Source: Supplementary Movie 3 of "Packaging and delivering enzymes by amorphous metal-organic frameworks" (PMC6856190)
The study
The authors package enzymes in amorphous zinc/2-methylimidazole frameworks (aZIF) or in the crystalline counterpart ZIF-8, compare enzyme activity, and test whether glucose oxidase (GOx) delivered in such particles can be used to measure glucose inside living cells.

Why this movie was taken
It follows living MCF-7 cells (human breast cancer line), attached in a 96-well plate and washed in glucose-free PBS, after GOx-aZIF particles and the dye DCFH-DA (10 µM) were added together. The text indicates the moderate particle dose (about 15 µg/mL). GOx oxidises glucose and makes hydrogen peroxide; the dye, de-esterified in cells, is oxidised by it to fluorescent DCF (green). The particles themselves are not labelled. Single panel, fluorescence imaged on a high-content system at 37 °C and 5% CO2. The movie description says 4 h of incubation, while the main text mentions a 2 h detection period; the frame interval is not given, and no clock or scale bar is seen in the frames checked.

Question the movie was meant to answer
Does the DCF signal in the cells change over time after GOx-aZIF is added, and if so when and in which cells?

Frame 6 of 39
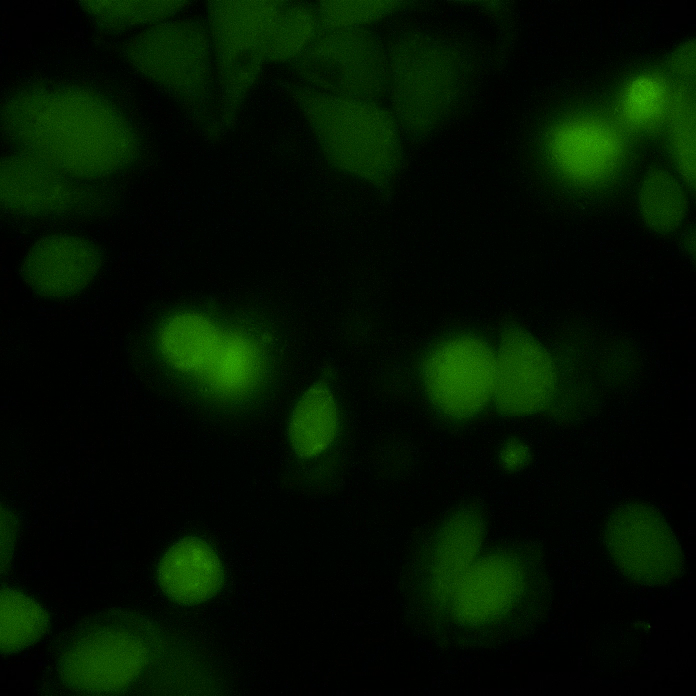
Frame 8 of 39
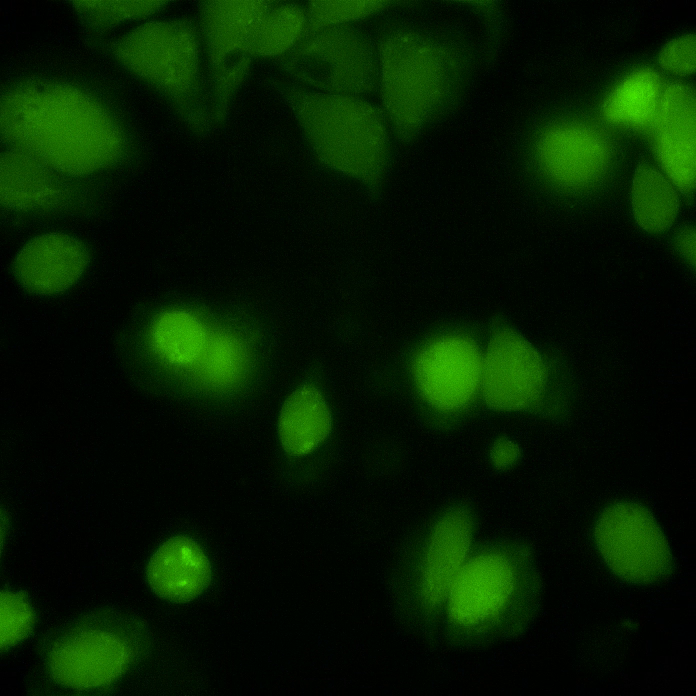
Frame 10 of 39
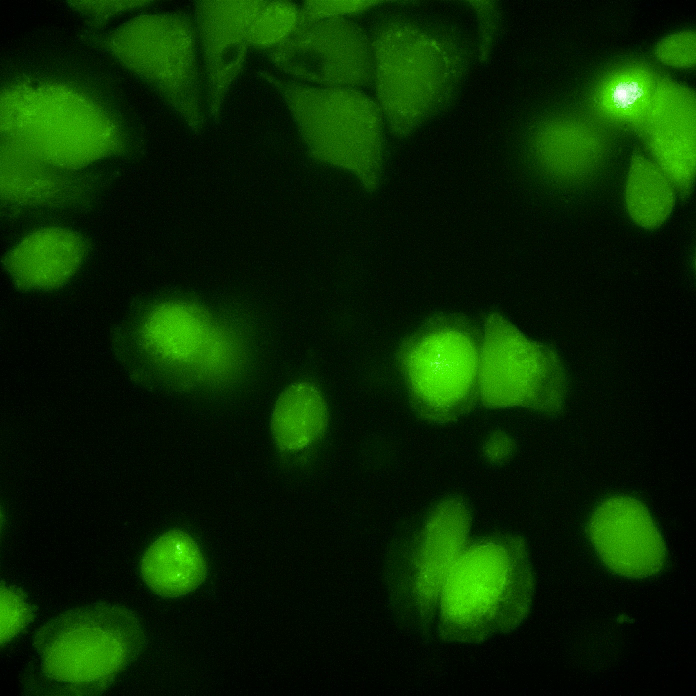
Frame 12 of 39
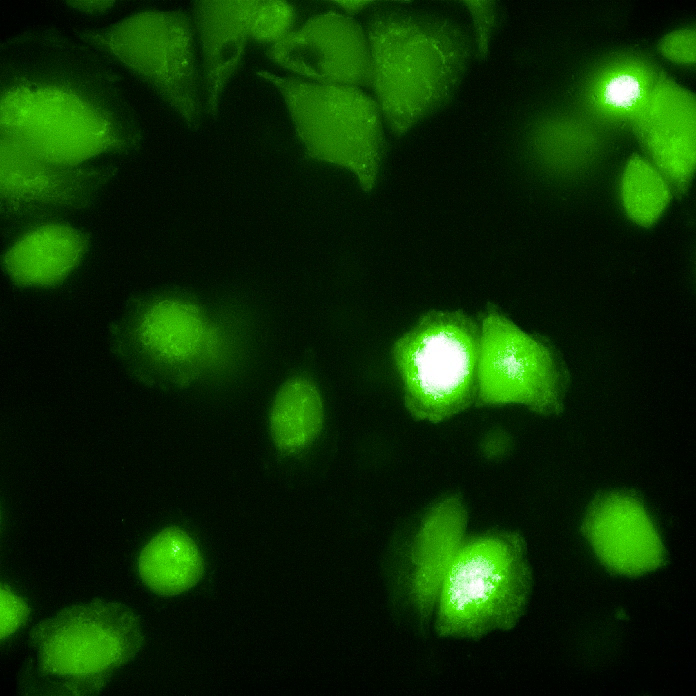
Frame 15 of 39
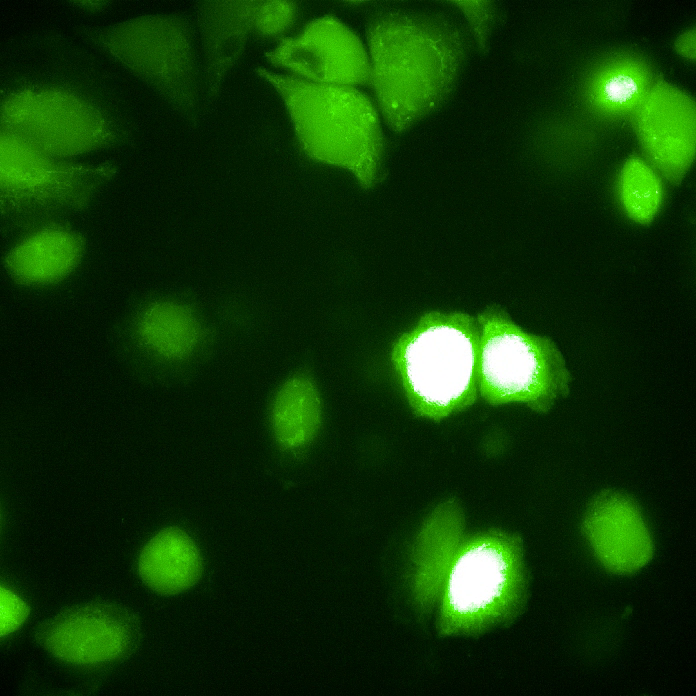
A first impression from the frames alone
Cells of similar DCF brightness split into bursting and non-bursting fates. Frames: around frames 8-10 the oval single cell and the larger lower-pair cell have broadly similar DCF signal. By frames 12-15 the lower-pair cell fills with saturated signal, while the oval cell peaks unsaturated and then fades. The touching elongated cell also fails to burst. The diamond-shaped cell was unremarkable at frame 10 yet bursts from frame 17. Early signal therefore seems a poor predictor of fate, which argues against simple scaling with dye load. Inference: a threshold, such as exhausted peroxidase or glutathione defence, lysosomal rupture releasing GOx or iron, or radical amplification by the dye itself. Different endocytosed doses would also fit. Clipping hides the peaks and few cells are in view.

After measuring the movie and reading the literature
Unequal cell brightening; flash exaggerated by display colours
In one field of breast cancer cells given a peroxide-making enzyme, 5 of 18 measured cells turned white and 13 did not; the colour scale makes the change look more sudden than it is, but whether there are truly two kinds of cell cannot be tested because the bright peaks are cut off.

What cannot be tested comes first. Whether cells fall into two groups needs unclipped peaks, and all 5 whitening cells reach the top of the colour scale. No cause can be tested: particles are unlabelled, dye load is not measured, and no enzyme-free movie is supplied.

What is seen, in 18 MCF-7 cells of one field: 5 turn white and 13 do not. The first reader's pair is not well matched, the large lower cell already exceeding the oval cell at frame 8 (156 v 124) and frame 10 (219 v 138). But matched cells do diverge: of 4 cells within 16 units at frame 8, 2 whiten and 2 peak lower and fade. The diamond is among the four dimmest at frame 10 and whitens from frame 17. Early level nevertheless carries some information: rank correlation with peak is 0.74 at frame 4 and 0.46 at frame 8, the latter interval including zero.

The flash is exaggerated. Colours run green to about 240 and then sweep to white, with the display changing about three to five times faster in the white band by a temporal estimate, or about 1.8 times by a spatial one. 

Display is not everything. Before reaching white, 5 of 5 whitening cells accelerate (1.51-1.94, frames 7-9 v 4-7), more than the others as a group (p=0.035), though not clearly with a shorter window (p=0.095). Yet 7 of 13 non-whitening cells also exceed 1.3 and one shows the greatest acceleration, 2.64. That overlap argues against a distinctive trigger without excluding one. Matched dim cells flatten over frames 8-10 while the matched bright ones do not.

With GOx-ZIF-8 no cell saturates. In Movie 5 both measured HepG2 cells saturate and neither L02 cell does, a difference of cell type. Neither movie repeats a split among like cells.

Bath signal rises while cells fade, consistent with dye loss, which is documented in hepatic lines. Uneven particle dose is equally plausible; Supp. Fig. 49 gives only mean uptake.

The paper prints this field in Fig. 3b and plots six unequal cells in Fig. 3c,d, explained by glucose uptake. It does not test early level against fate. Verdict: reported heterogeneity, visually exaggerated; threshold possible but undemonstrated, about 15-20%. Unsaturated raw images with labelled particles and inactive enzyme would decide.

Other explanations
1. Threshold or exhausted defence: about 20%. For: 5 of 5 whitening cells accelerate beforehand, more than the others in one of two windows; 2 of 4 frame 8-matched cells diverge; peroxiredoxin models can be switch-like (PMC11852172). Against: 7 of 13 non-whitening cells also exceed 1.3; no common trigger level or time (white from frames 10-17). Needs unsaturated data and a glutathione or peroxide reporter: not available.
2. Unequal particle dose as main cause: about 35%. For: dose per cell is over-dispersed (PMC6538724). Against: untested here; Supp. Fig. 49 gives only population means.
3. Dye loading or efflux as main cause: about 30%. For: frame 4 level correlates with peak; bath rises. Against: diamond, speckle.
4. Unequal glucose use (authors): about 20%. No per-cell glucose measured.
5. Lysosomal escape of particles: about 5% as the trigger. Supp. Fig. 47 shows some GOx-aZIF outside lysosomes in a fixed-time image; not timed here.
6. DCF radical amplification: about 5%; needs an enzyme-free movie, none supplied.
7. Focus, rounding, thickness: contributes; not separable.
Rivals 2-4 are causes beneath the graded description, so figures overlap.

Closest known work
Nearest: PMC6856190 (source, opened): same field and unequal single-cell DCF peaks, read as glucose uptake. Left as new: only that frame 8-matched cells can diverge (2 of 4 whiten), the late diamond (1 cell), and pre-white acceleration (5 of 5 v 7 of 13) in one field.
PMC8147027 (opened): DCF poorly retained, about half lost in 20 min; hepatic lines, no GOx particles.
PMC6538724 (opened): nanoparticle dose per cell over-dispersed; no peroxide readout.
PMC11852172 (opened): model of ultrasensitive peroxide-peroxiredoxin behaviour; no DCF cells.
PMC6189216 (search listing only, not opened): PRDX1 in breast cancer cells with glucose oxidase as pro-oxidant.

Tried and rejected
- My first claim that peaks have no gap (unclipped 109-231, others at least 260): withdrawn, since the upper group is clipped.
- My first claim that whitening cells do not accelerate: contradicted. Using raw green below white gave 5 of 5 above 1.3 v 4 of 13 (Fisher p=0.029), but windows differed between cells; a common window gave 5 of 5 v 7 of 13.
- Ratio from frames 8-11 gave 4 of 5 v 4 of 13 above 1, Fisher p=0.12, and crosses the white band in some cells.
- Growth over frames 7-9 alone: no clear difference (p=0.117).
- Elongated cell: automatic track drifted, replaced by hand position.
- Spatial calibration of the white band gave 1.8, a milder exaggeration than the temporal 2.7-4.7; edge blur probably lowers it. Rise quartiles are wide (1.7-4.1); scale factors 3, 5, 8 left rank correlations unchanged.
- Rim signal as a stand-in for clipped peaks: agreed with centres in oval, lowR, speckle, failed in midL, vac, poly; not relied on.
- Frames 38-39 are near-duplicates, outside the window.

